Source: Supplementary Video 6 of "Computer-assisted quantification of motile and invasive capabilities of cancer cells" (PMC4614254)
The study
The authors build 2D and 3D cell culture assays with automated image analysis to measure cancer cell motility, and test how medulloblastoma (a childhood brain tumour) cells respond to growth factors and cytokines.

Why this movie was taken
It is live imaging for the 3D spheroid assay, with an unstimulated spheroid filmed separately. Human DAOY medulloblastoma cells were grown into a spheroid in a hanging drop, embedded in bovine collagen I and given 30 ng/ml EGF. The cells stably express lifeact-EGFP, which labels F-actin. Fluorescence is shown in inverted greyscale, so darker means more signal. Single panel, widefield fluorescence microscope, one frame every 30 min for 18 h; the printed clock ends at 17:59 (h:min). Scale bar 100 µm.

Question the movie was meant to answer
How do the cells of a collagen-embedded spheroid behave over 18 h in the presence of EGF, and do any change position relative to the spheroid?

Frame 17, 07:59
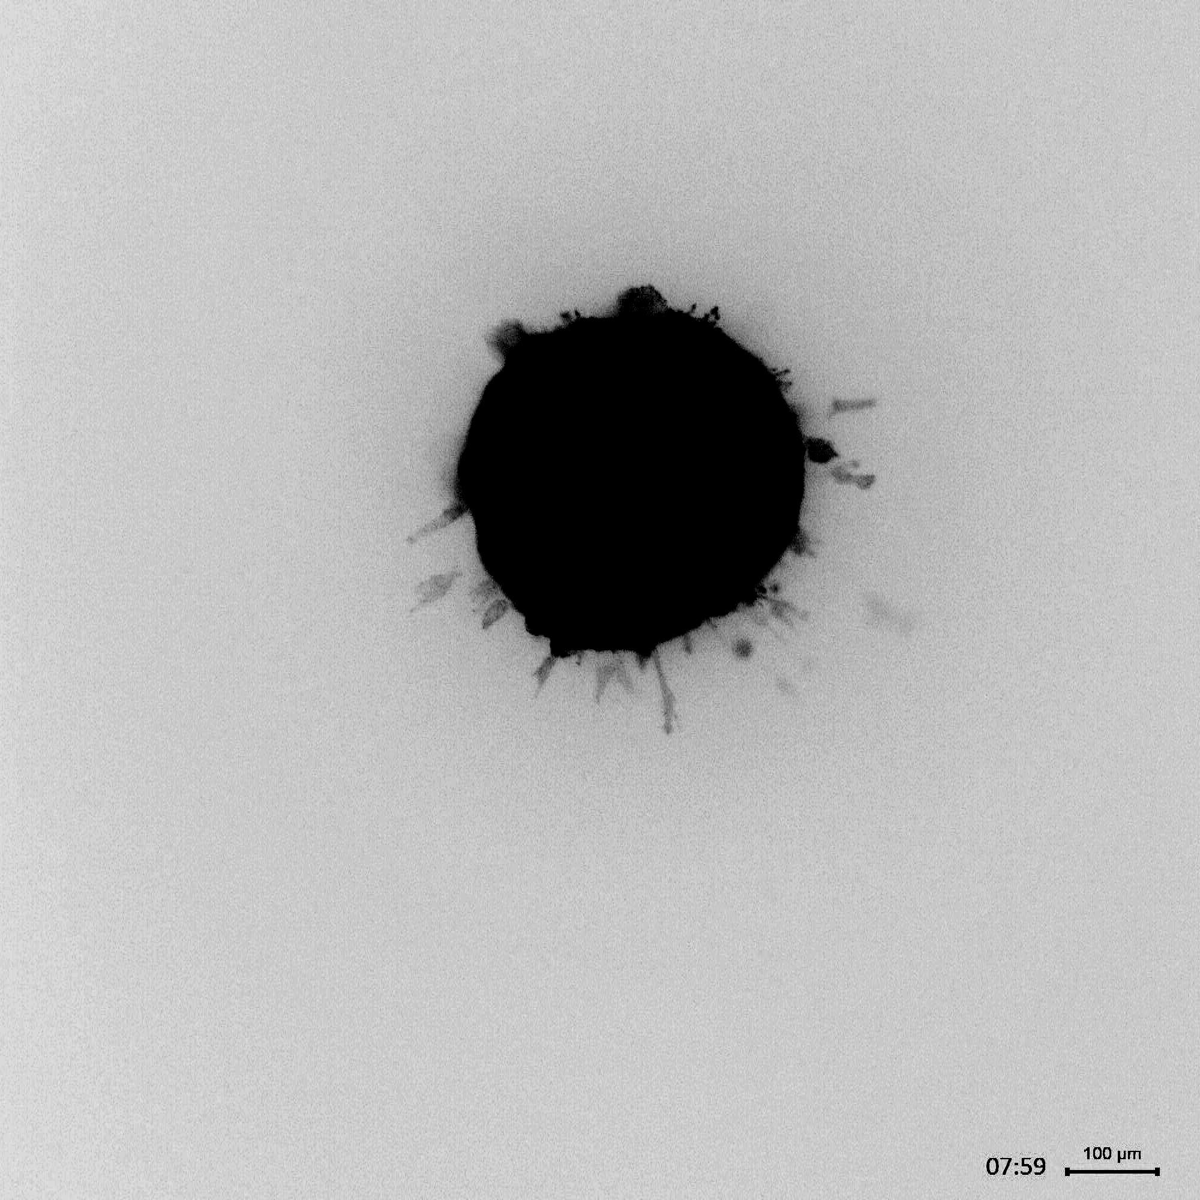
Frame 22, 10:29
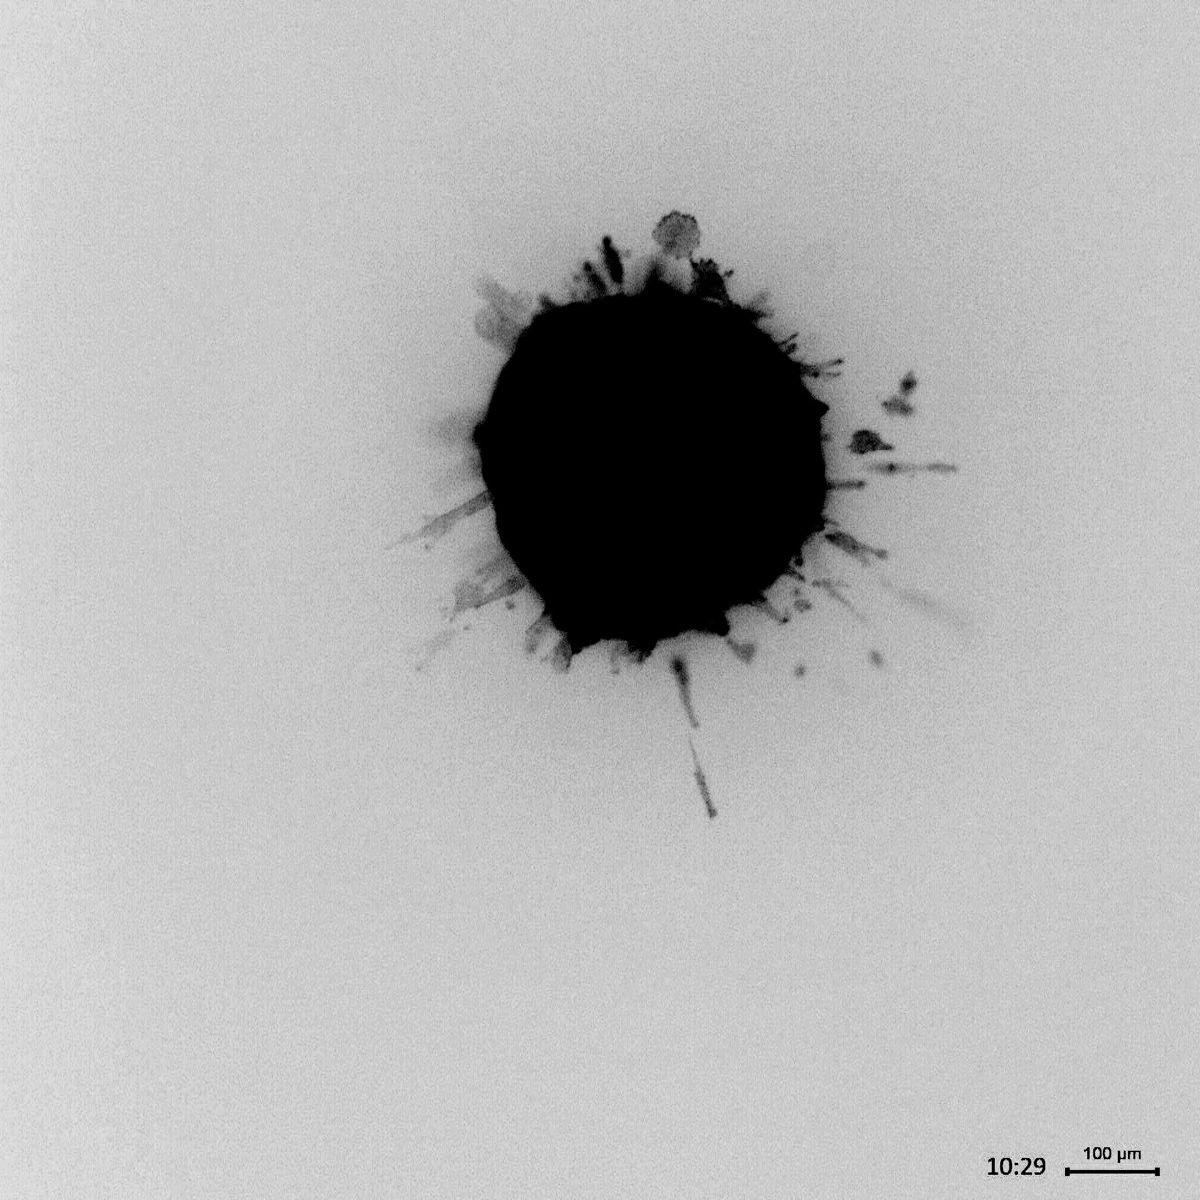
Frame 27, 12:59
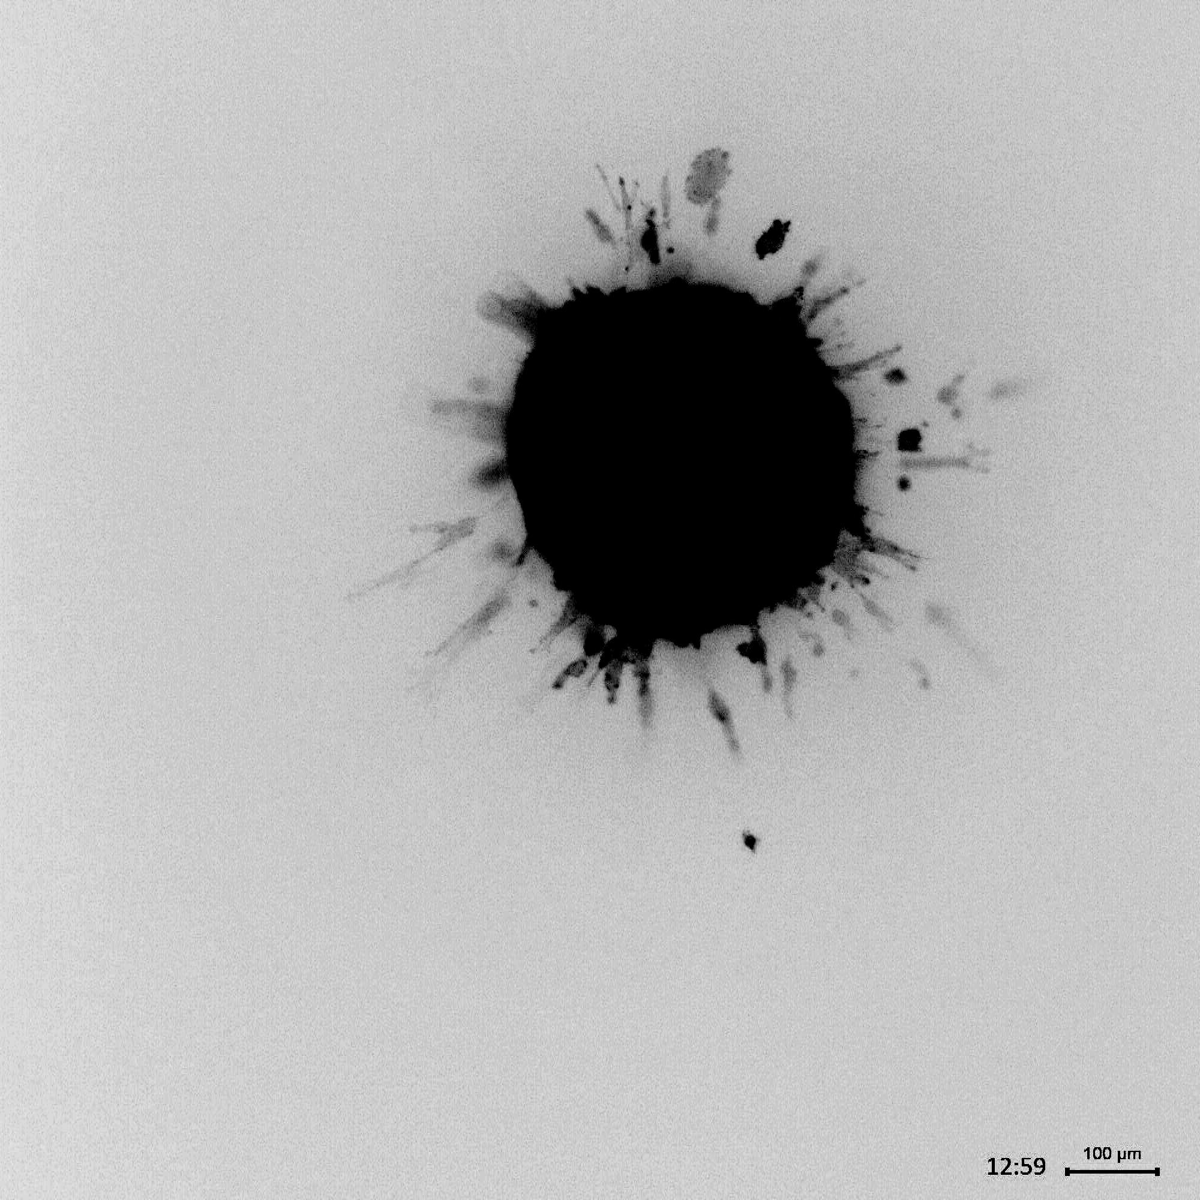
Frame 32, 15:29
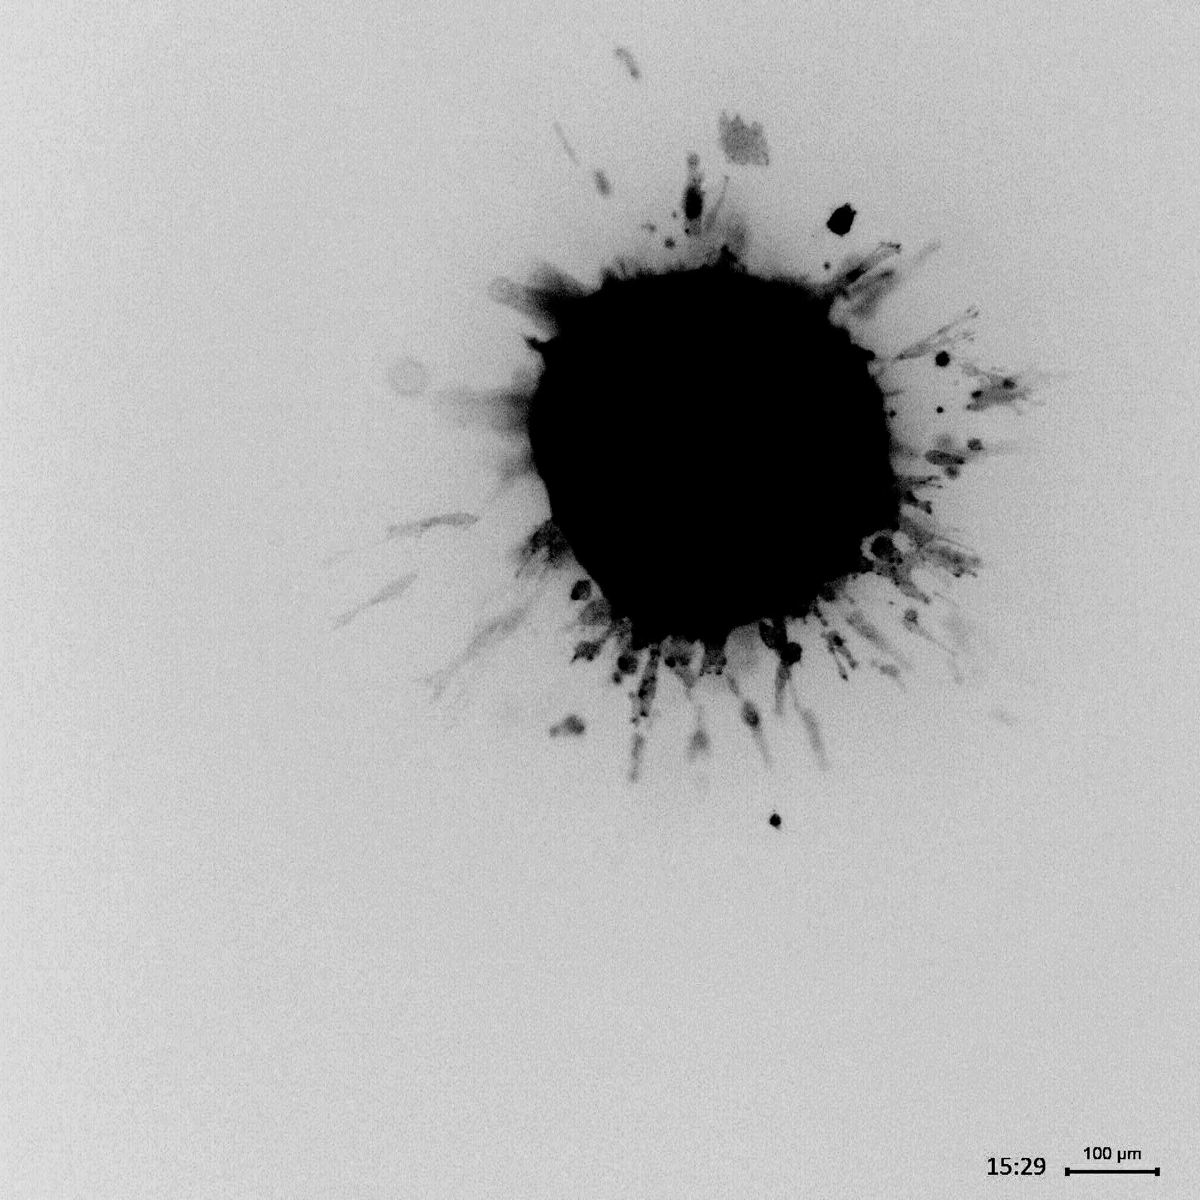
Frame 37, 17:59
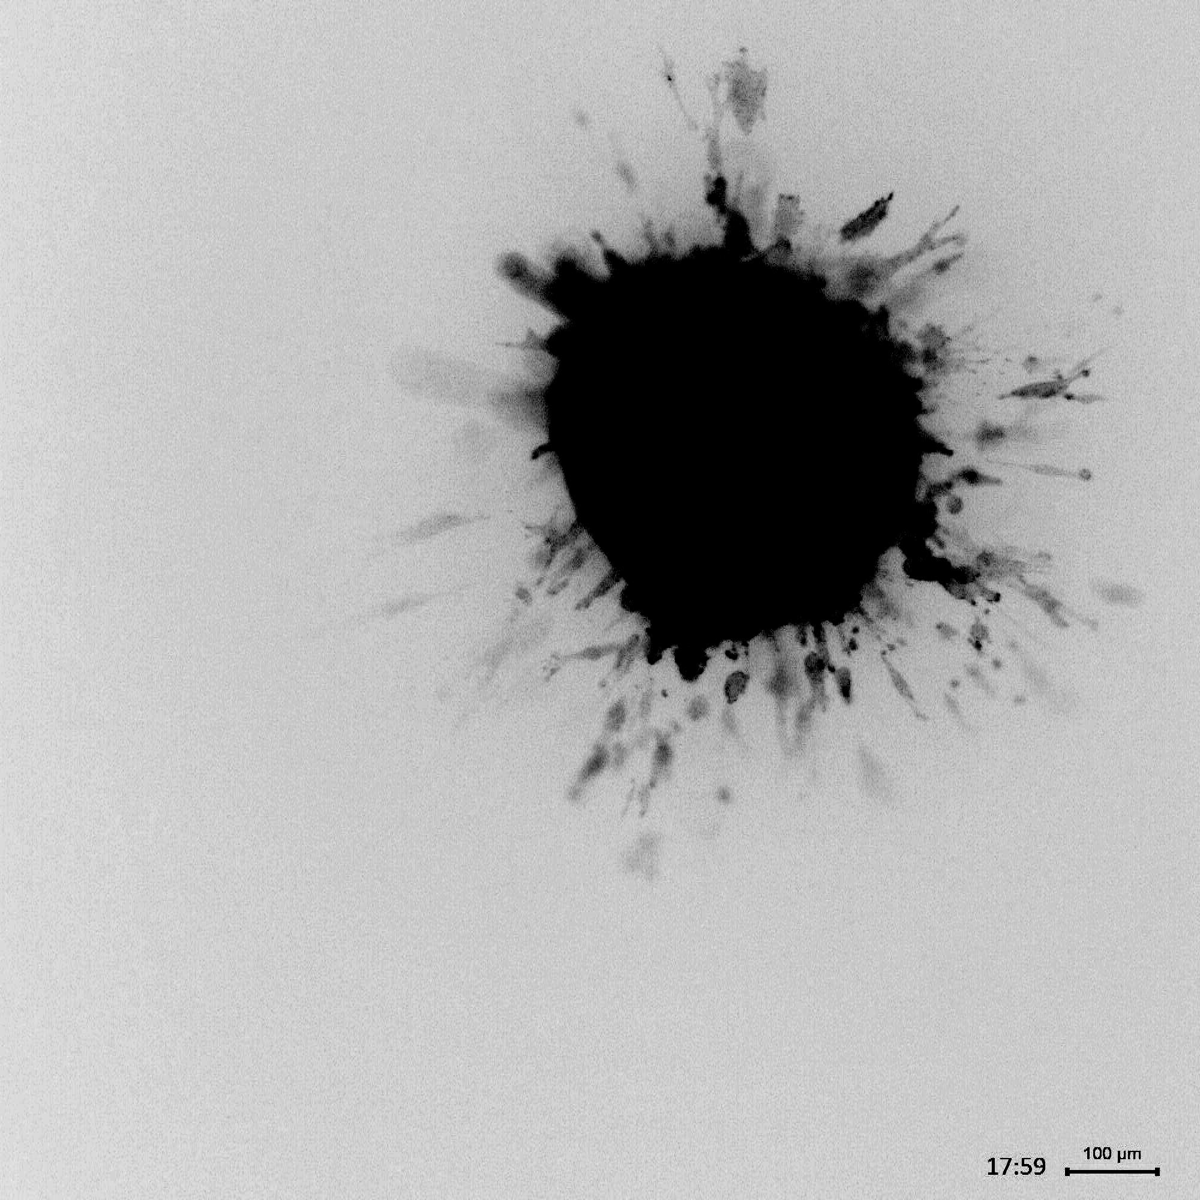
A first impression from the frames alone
An early leader shortens, condenses to a small sharp sphere, stalls for hours, then vanishes within one frame interval. Seen: the spindle is free by 09:29-09:59. It shortens from about 85 to 50 µm by 10:59 and becomes a dense body under 20 µm by about 11:59. It shrinks to about 14 µm, is still sharp at 16:29 and is absent at 16:59, while nearby cells stay visible. Known: isolation, confinement or loss of adhesion can injure cells, and loss of membrane integrity releases cytosolic reporter. Inference: a fast invader became non-motile and probably lysed, so early departure may carry a survival cost. Over four hours as a compact sphere without dividing argues against ordinary mitotic rounding, though not against mitotic arrest.

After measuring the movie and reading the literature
A lone invading tumour cell probably dies
One tumour cell that crawled out early into the gel crumpled into a small dense ball, sat there for at least three and a half hours, then lost about 97% of its visible fluorescence within half an hour, leaving a faint spot where it had been, which most likely is ordinary cell death ending in membrane rupture.

No test that would prove death exists here: there is no caspase, membrane, nuclear or z-stack signal. What follows is one cell.

The event is real. A spindle-shaped invader runs ahead of a second cell below the spheroid. Its fitted length drops from 89 µm at 10:29 to 63, 43, 33 and 26 µm. It is lobed at 11:59-12:29, then from 12:59 a dense ball about 14 µm wide, shrinking to 13 µm. Outward progress ends at frame 25. At frame 34 the ball is sharp; at frame 35 it is gone.

Did it empty or leave focus? The signal falls about 97% in one interval, while background and regional sharpness hold steady. A faint spot stays on the drift path in 3 of 3 later frames, more than twice as deep as any of 3,000 blank samples per frame. A body blurred by up to 20 px would leave far more signal than is seen. The limits count too: at 30 px blur the wide aperture is no larger than the background bias and the spot filter barely responds; the spot does not fade over an hour; and the blanks come from an emptier region. Lifeact-EGFP is soluble, so rupture should release it (established knowledge).

Rounding alone is not death. Of six dense balls followed by hand, two lose signal in place, two open or are replaced by a flatter cell, one persists and one is ambiguous. The s6 leader rounds for 1.5-2 h and opens with most signal retained. The nearest parallel, in s2, fades over an hour, but is only about 6 µm wide and may be a fragment.

I conclude that this cell probably died in an apoptosis-like way and then lost membrane integrity, about 80% likely; strong defocus is the main rival. The cause is untested, phototoxicity included. The survival-cost idea is not supported: one of two early leaders followed is lost, with no rim-cell rate.

The passages I read and Figures 3-5 do not report it; supplement text was read, its image pages and Figures 1-2 were not viewed. PMC5253725, opened, describes sudden release of a soluble probe as secondary necrosis. Only the setting is new, and interest is low.

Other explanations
1) Left the focal plane: about 0.10. For: widefield, depth of field about 50 µm, very strong blur not firmly excluded, residue very weak. Against: sharp at frame 34, neighbours unchanged, spot stays co-located, apertures at blur up to 20 px far exceed the data.
2) Mitotic rounding or arrest, then division or re-spreading: about 0.07. For: s6 leader rounds for 1.5-2 h (frames 30-32) and opens into faint parts, keeping 26,653, 23,847, then 17,348; a main right-side ball (frames 31-35) is replaced by a flatter cell at frame 36 (identity not tracked). Against here: lobed collapse, shrinkage, at least 3.5 h, no daughters, 97% loss.
3) Bleaching or display change: below 0.01; sudden, one body, background stable.
4) Engulfment or removal: about 0.02; no cell seen arriving at frames 34-35.
Within death, phototoxic, anoikis or spontaneous causes cannot be separated.

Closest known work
PMC5253725 (opened): live imaging of cells with a soluble fluorescent caspase probe; a few cells suddenly release it after cleavage, called secondary necrosis. Same: abrupt loss of a soluble fluorescent protein late in death. Differs: induced death with a caspase readout, not an untreated-by-toxin spheroid invader in collagen. What is left as new: only the setting, one leader cell of a DAOY spheroid. Not opened, search listings only: PMC7723978 (apoptotic volume decrease), PMC4506363 (glioma spheroid live imaging), PMC6441013 (DAOY aggregates). Five searches found no report of leader death in DAOY spheroids, but they cover titles and abstracts only.

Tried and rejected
Whole-field focus jump (regional sharpness unchanged). Exposure step at frames 34-35 (none). Defocus of the one body (rejected up to about 20 px blur, not firmly beyond). s6 upper-right ball as a repeat of death (opens and retains signal). s6 lower-left ball (dense from about frame 29 to 37, not lost). s3 as a firm repeat (ball at frames 13-21, faint L-shaped smear at 22, gone at 23; lysis, re-spreading and focus loss not separable). s2 as a full match: with its 50 µm bar the ball is only about 6 µm wide, so it may be a fragment, and bead haze enters its sums. The frame 20 value in a check merged with the spheroid and was not used. No systematic count of rounded bodies was made, and none could be run after the last call.

